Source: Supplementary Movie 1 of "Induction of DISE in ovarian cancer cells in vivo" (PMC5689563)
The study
The authors introduce short RNAs derived from the CD95 ligand gene into human cancer cells, in culture and as mouse xenografts, and test their effect on the cells.

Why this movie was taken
It shows HeyA8 human ovarian cancer cells carrying pTIP-shL3, a vector that expresses the shRNA shL3 when doxycycline (Dox) is added. The movie list names no Dox here; the companion movie shows the same cells plus Dox. The images are greyscale phase contrast with no fluorescent marker displayed, in a single panel, from an IncuCyte live-cell imager with a 10x objective. The printed clock runs from day 6, 12:00 to day 13, 12:00. The field is 1.70 x 1.27 mm; scale bar 300 µm.

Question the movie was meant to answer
How do the number, shape and coverage of the cells in this field change, if at all, over the recorded days?

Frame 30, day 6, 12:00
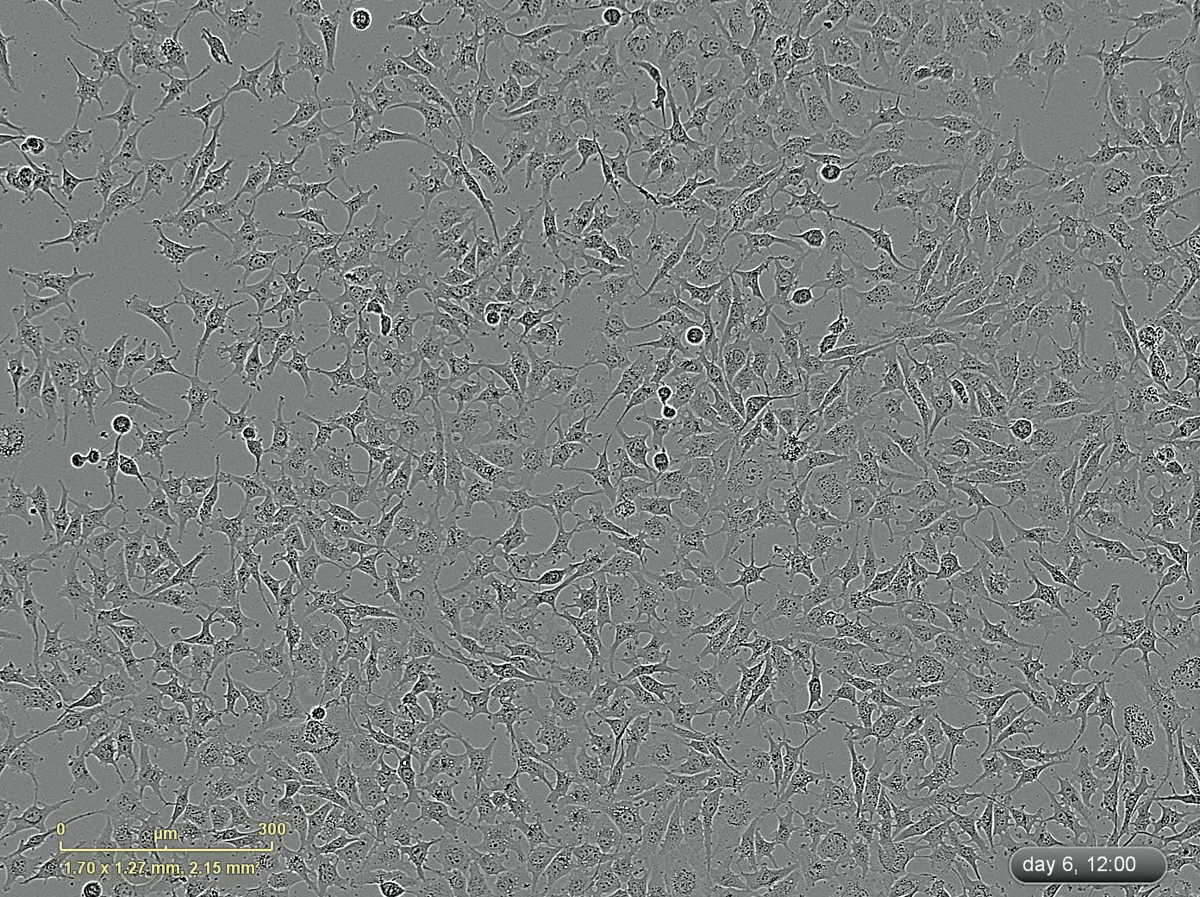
HeyA8 is a human ovarian cancer line whose cells grip the plastic, crawl, and divide, rounding up for mitosis and then respreading as two daughters. With nutrients and space they should fill gaps until crowding slows them. Here each cell carries pTIP-shL3, in which doxycycline relieves repression of a promoter driving shL3. In this group's other work, CD95L-derived shRNAs are processed into small RNAs that enter the RNAi machinery, silence sets of survival genes and kill cancer cells. No Dox is listed for this movie, so it probably asks how the cells behave with the hairpin largely off, although leaky expression is possible.

At day 6 the population is well attached and mostly viable-looking, forming a dense but incomplete monolayer. Most cells are flat, spindle-shaped or star-shaped, with thin processes reaching neighbours or open plastic, a motile, mesenchymal-like form. Bare substrate remains, especially toward the sparser upper-left edge, so there is still room to grow. Scattered round, phase-bright cells, some paired, may be in mitosis or detaching to die; one frame cannot separate these. A few broad, heavily granular cells stand out, possibly stressed, polyploid or dying. The test is whether the gaps close over the following days.

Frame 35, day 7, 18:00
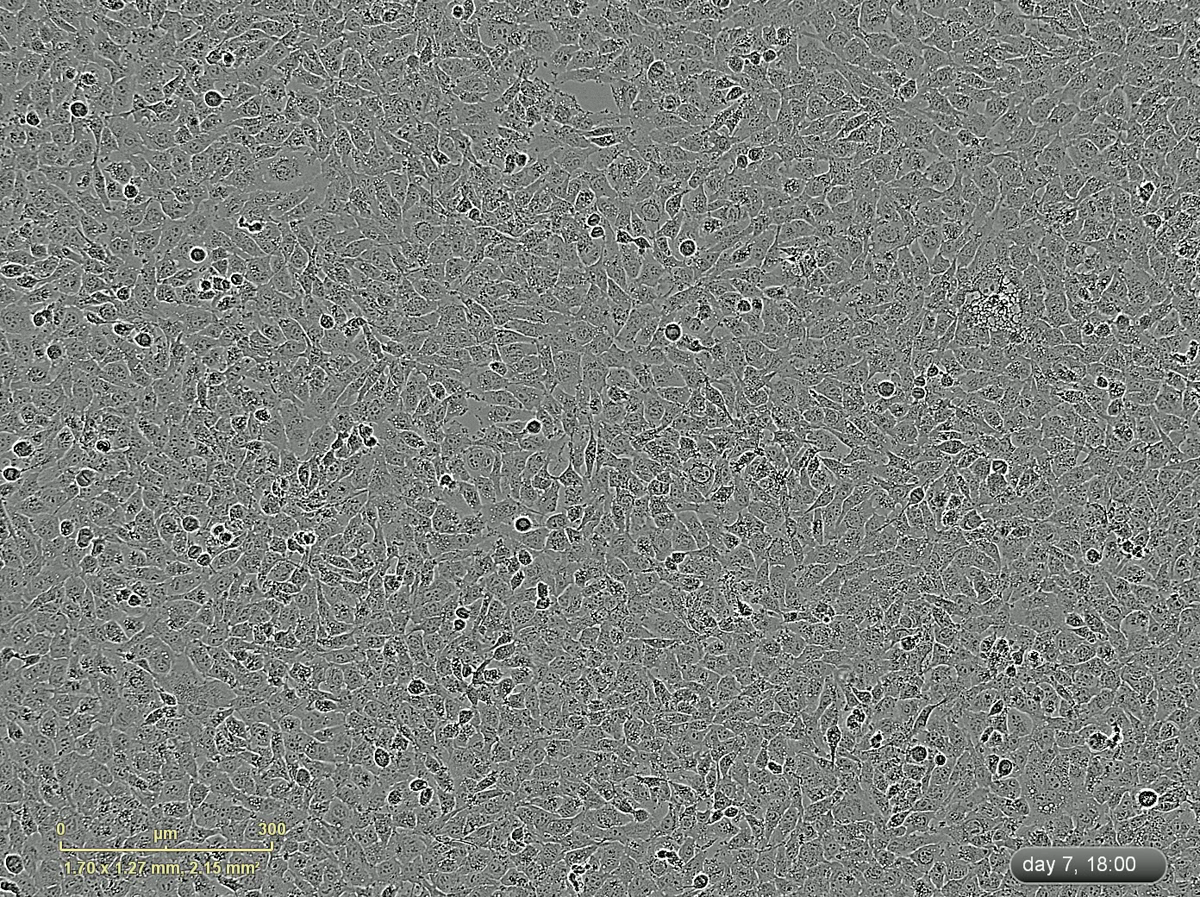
The cells have proliferated and spread until they form a nearly continuous sheet, leaving only small slivers of bare plastic. Within the first six hours many had already flattened and broadened, so early coverage comes from spreading as well as new cells. Over the next day the open areas filled from all sides, including the sparse upper-left region. Cell number has clearly risen, plausibly by about one doubling. As neighbours met, the star and spindle forms gave way to compact, polygonal cells, probably because contact limits protrusion and migration.

Round, refractile cells are now more numerous. Smooth, paired ones are probably mitotic, while irregular, fragmented clusters look more like dying cells or debris; six-hour sampling misses most divisions. At least one giant vacuolated cell stands out among its neighbours, suggesting stress in a minority. Any leaky shL3 is evidently not stopping growth, though control-hairpin cells would probably look the same.

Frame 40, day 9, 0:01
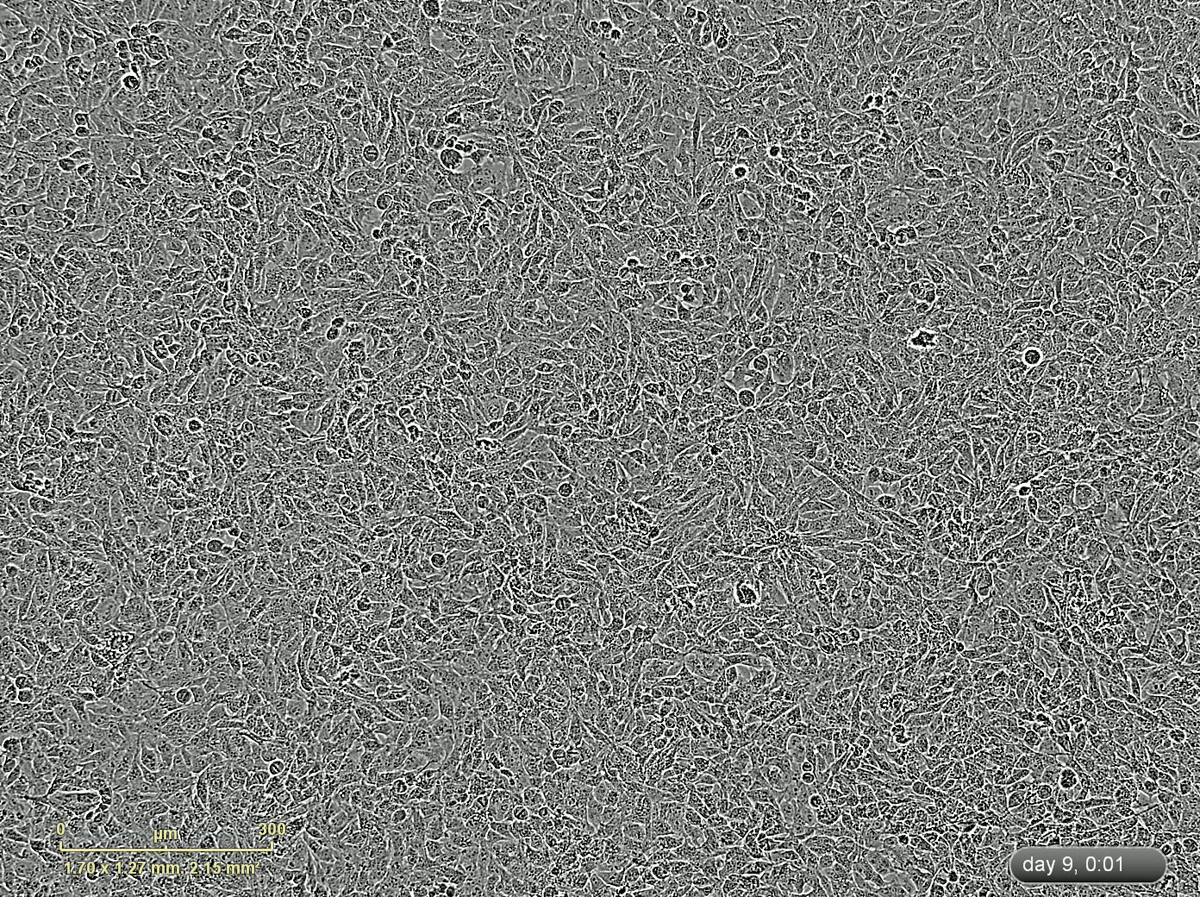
The HeyA8 cells have kept dividing after meeting one another and are now packing into a confluent, crowded layer rather than expanding into open plastic. The last slivers of substrate are almost gone, and each cell occupies less area. The broad polygonal outlines have given way to narrow spindles, many lined up in local streams and a few fanning out radially, so that polygonal form was transitional. Crowded mesenchymal-like cells commonly align this way, because neighbours steer each other's protrusions; some may also be overlapping.

Round cells, often paired, stayed abundant through the middle of day 8, then thinned by day 9. Probably fewer cells are entering mitosis as contact and nutrient depletion slow the cycle, although rounded cells are also harder to pick out in a dense layer. One irregular refractile clump persisted for about a day, which fits dead material better than mitosis. A giant vacuolated cell, probably the one seen on day 7, stretches out and travels roughly 100–200 µm every six hours until it leaves past the top edge around day 8, 12:00. It was therefore alive and motile despite its vacuoles, and its later fate is unknown. No widespread death is visible.

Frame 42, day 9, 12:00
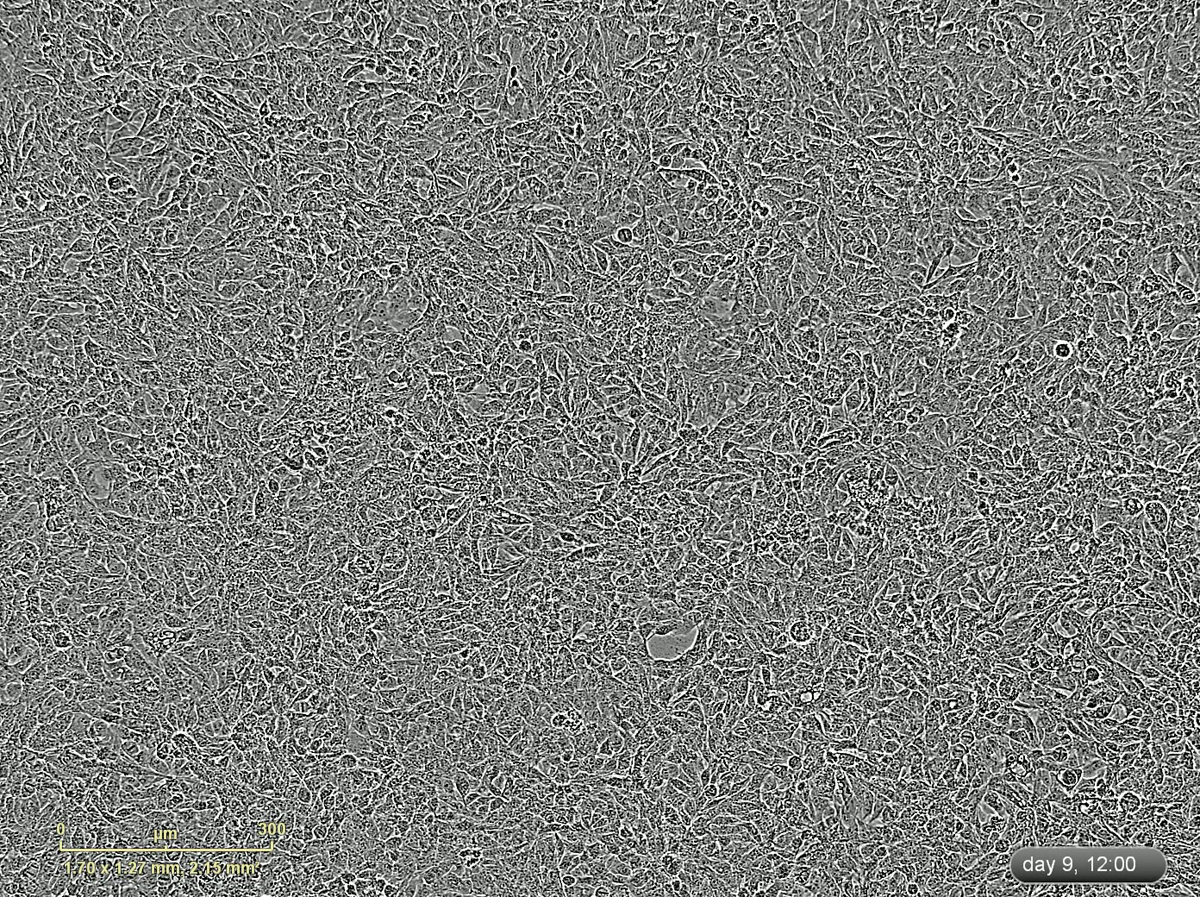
The HeyA8 layer is still packing more tightly, but the pace has slowed and there is almost no plastic left to claim. Individual outlines are finer and harder to separate, with short spindles in local swirls and fans, so cells are probably being compressed and partly overlapping. Rounded cells, still scattered through the layer at the start, thin out further within six hours. This supports declining mitotic entry as crowding and probable nutrient depletion act, although crowding may also hide some divisions.

One refractile sphere appears to persist throughout; normal mitotic rounding usually lasts about an hour, so this cell is more likely arrested, dying or dead. A large, round granular cell also seems to persist nearby, fitting a stressed minority.

A smooth, sharply bordered space about 75 µm across appears by 6:00 and is clearer by 12:00. It could be a local tear where cells retracted or a large vacuole in a swollen cell. The surrounding sheet remains intact, with no general loss of cells.

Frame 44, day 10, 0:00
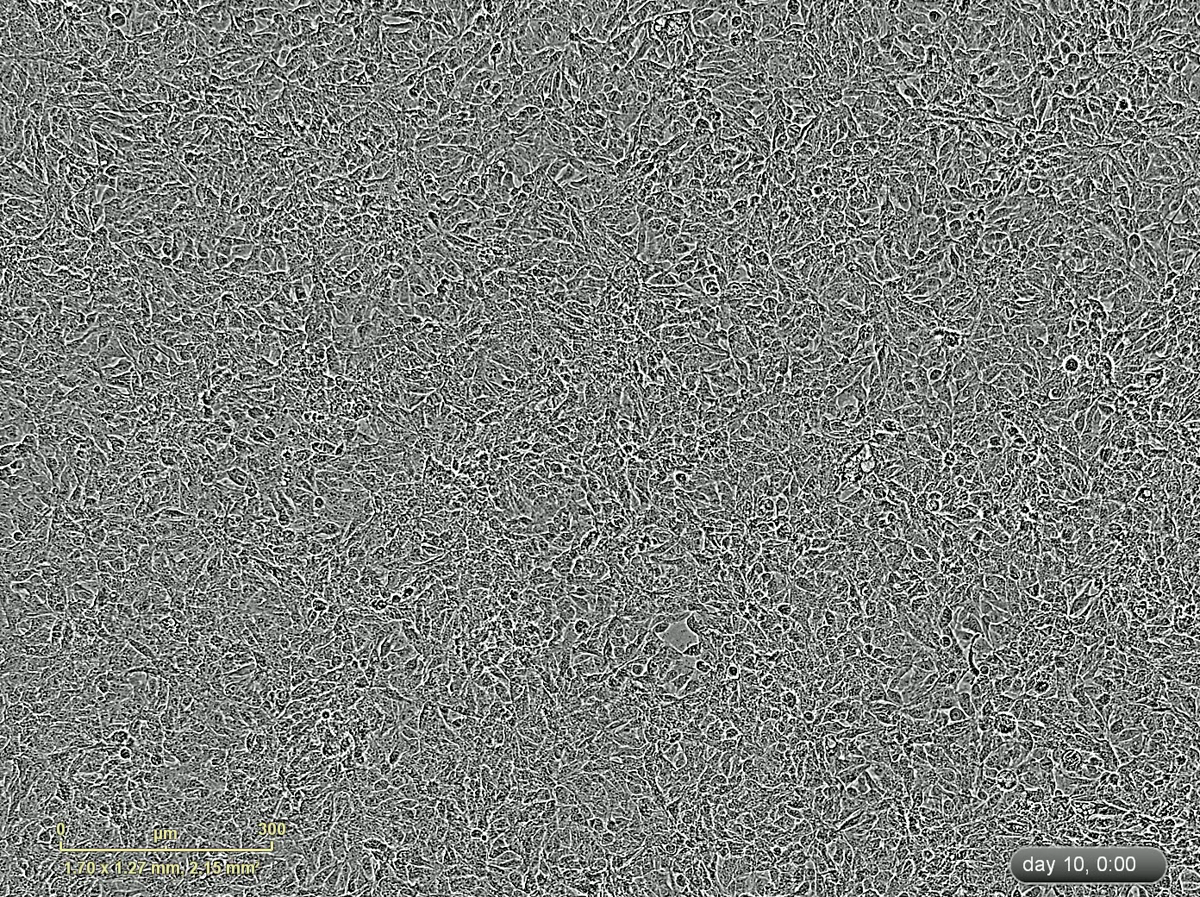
The HeyA8 layer has largely reached a plateau: the cells stay confluent as short, tightly interlocked spindles, and any further rise in number is too small to judge by eye. Crowding and probably spent medium now limit growth, yet the cells still move and reshape within the sheet.

The smooth space shows this best. It shrinks from about 75 to roughly 50 µm, and its rounded rim becomes angular and concave as neighbours push in. That favours a gap between cells over the large vacuole suggested earlier, and the sheet is slowly repairing it.

A few cells are faring badly. A giant vacuolated cell is rounded and sharply outlined at 18:00, then irregular with bright inclusions by 0:00, possibly collapsing. The refractile sphere persists another twelve hours, strengthening the case against normal mitosis. Small, dark, rounded cells look somewhat more numerous on one side of the field, perhaps squeezed upward or dying, though focus could contribute. There is no general cell loss.

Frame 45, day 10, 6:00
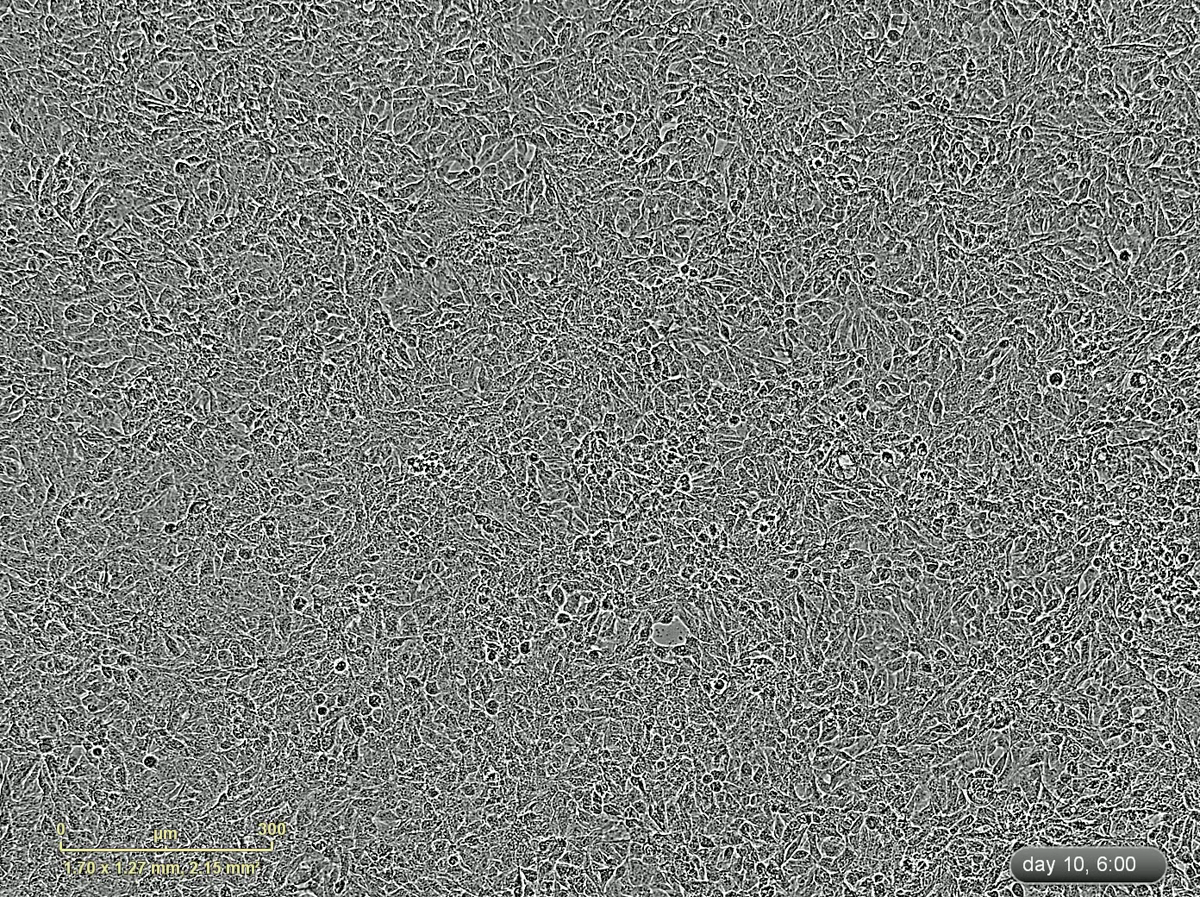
The HeyA8 sheet stays at its plateau over these six hours: it remains confluent, with no obvious change in cell number, but its members are still shifting. Spindles now form a clearer radial fan in the upper right half, so cells continue to realign with neighbours even though there is almost no plastic left to occupy.

The small gap has not closed further. It remains about 50 µm across, but its concave, angular rim has become rounder and lobed, so the earlier idea of steady repair was premature. Protrusion and retraction of the bordering cells are probably roughly balanced.

The sick minority persists. The vacuolated cell still holds bright inclusions, so it has not clearly collapsed, and a refractile sphere, probably the same one, remains near its earlier neighbours. Small, dark, rounded cells are somewhat more noticeable in the centre and lower left. Some may be mitotic, others crowded upward or dying; the layer shows no general loss.

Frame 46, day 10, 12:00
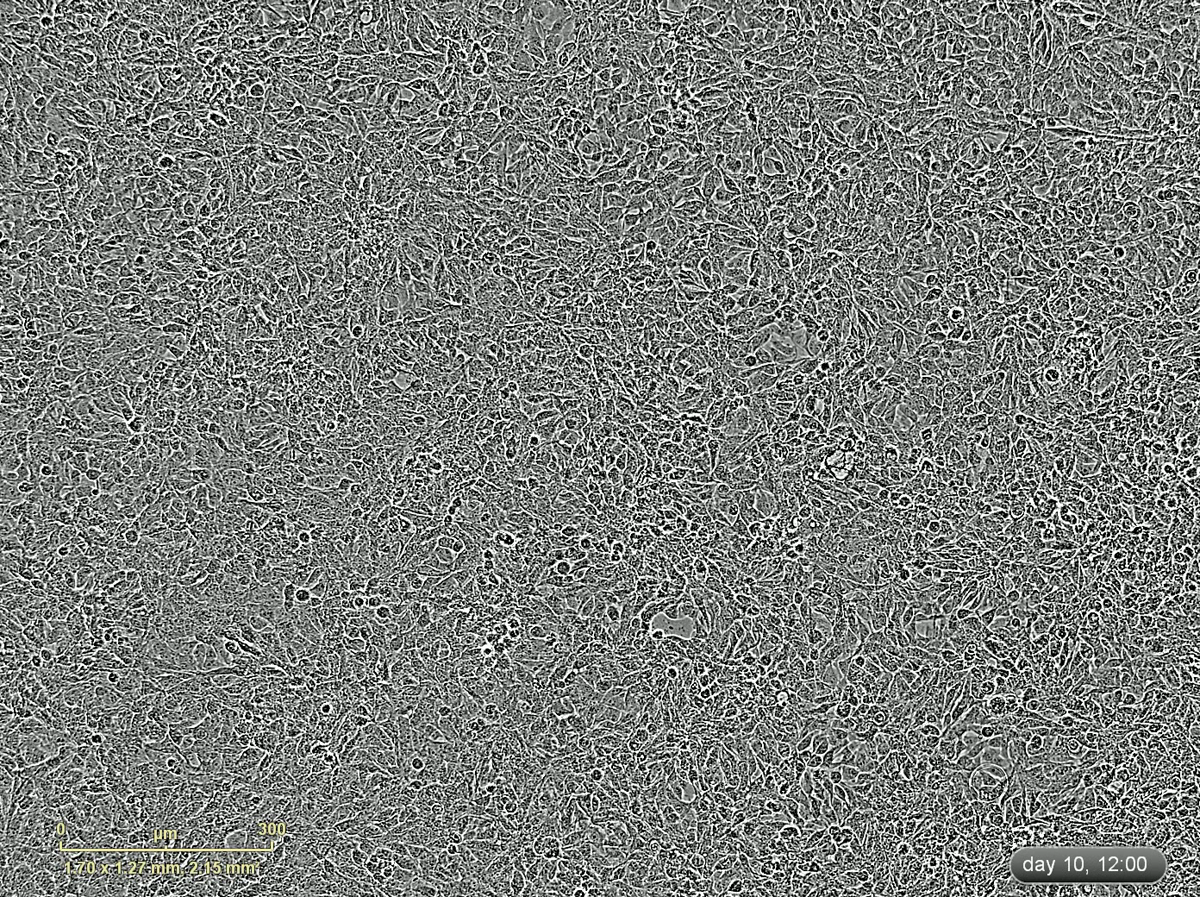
The HeyA8 layer remains confluent with no clear change in cell number, but its texture is becoming less even. Several smooth, pale patches now stand out among the tight spindles, mostly in the right half. The largest lies near the earlier radial fan, which is no longer distinct, so that alignment was temporary. Thin folds cross some patches, which suggests very flat, spread cells or stretched cell margins rather than bare plastic. Neighbours may be contracting and pulling the sheet thin locally, though a slight focus change could also reveal flat cells that were already there.

The established gap stays open and becomes more elongated and pinched at its waist, so its edges are moving without closing it.

The vacuolated cell's bright compartments look larger and more numerous, favouring progressive swelling over the collapse suggested earlier. One refractile sphere persists nearby. Small rounded cells remain scattered, but nothing indicates widespread death.

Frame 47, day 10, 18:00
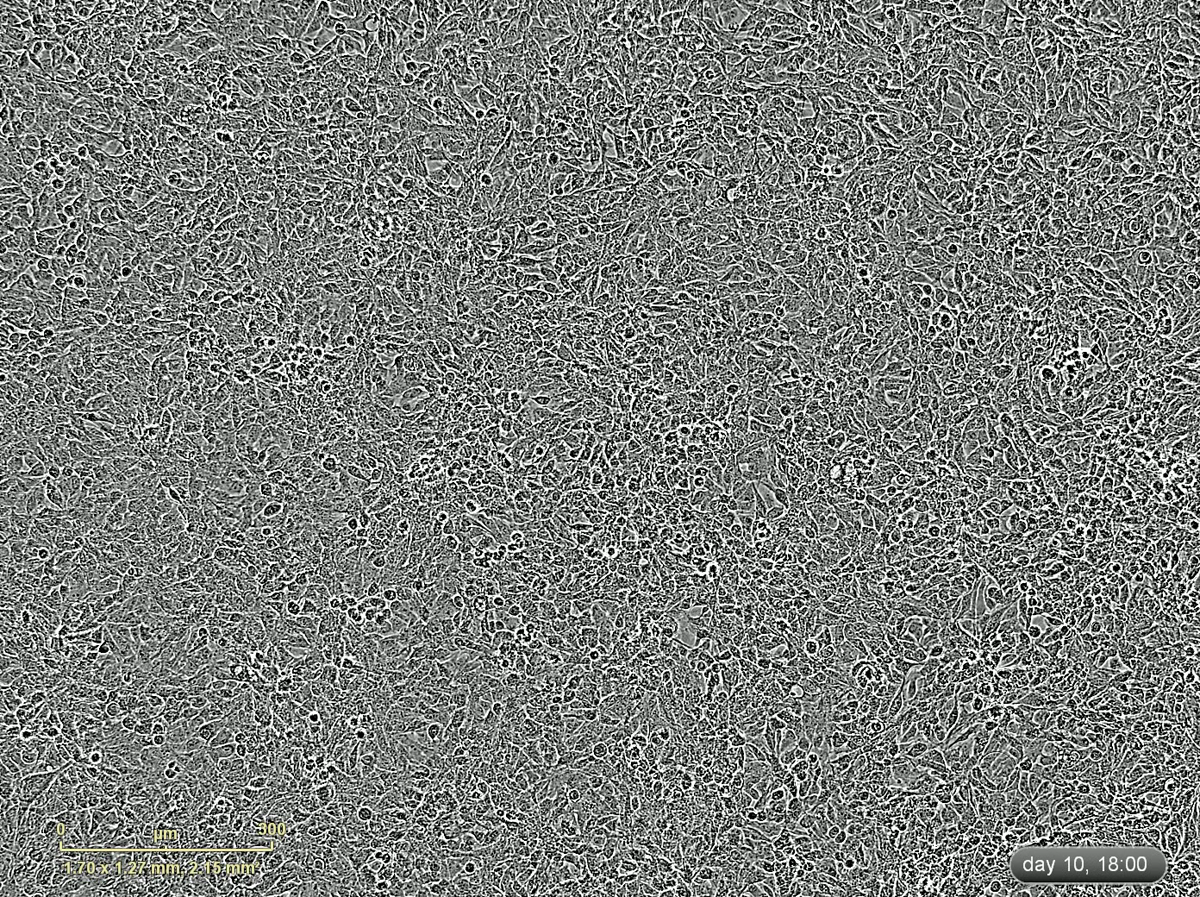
The HeyA8 sheet holds its plateau, but more small, rounded cells now sit in or on it, gathered in clusters through the centre, lower left and right rather than singly. Cells crowded out of the layer would probably collect like this, and some may be dying as medium runs down. Mitosis could account for a few, and a small focus difference may exaggerate the rise. The spindles beneath remain continuous, so any loss is scattered.

The vacuolated cell has shrunk from a wide body of bright compartments to a compact, irregular clump with a few bright bodies, so the swelling noted earlier was probably a step toward collapse and death. The nearby refractile sphere persists.

The established gap is smaller and angular again, fitting neighbours pulling across it, though its earlier reversals argue against calling this lasting closure. The largest pale patch has faded while others with thin folds appear elsewhere, so local thinning of the sheet is probably transient as cells shift.

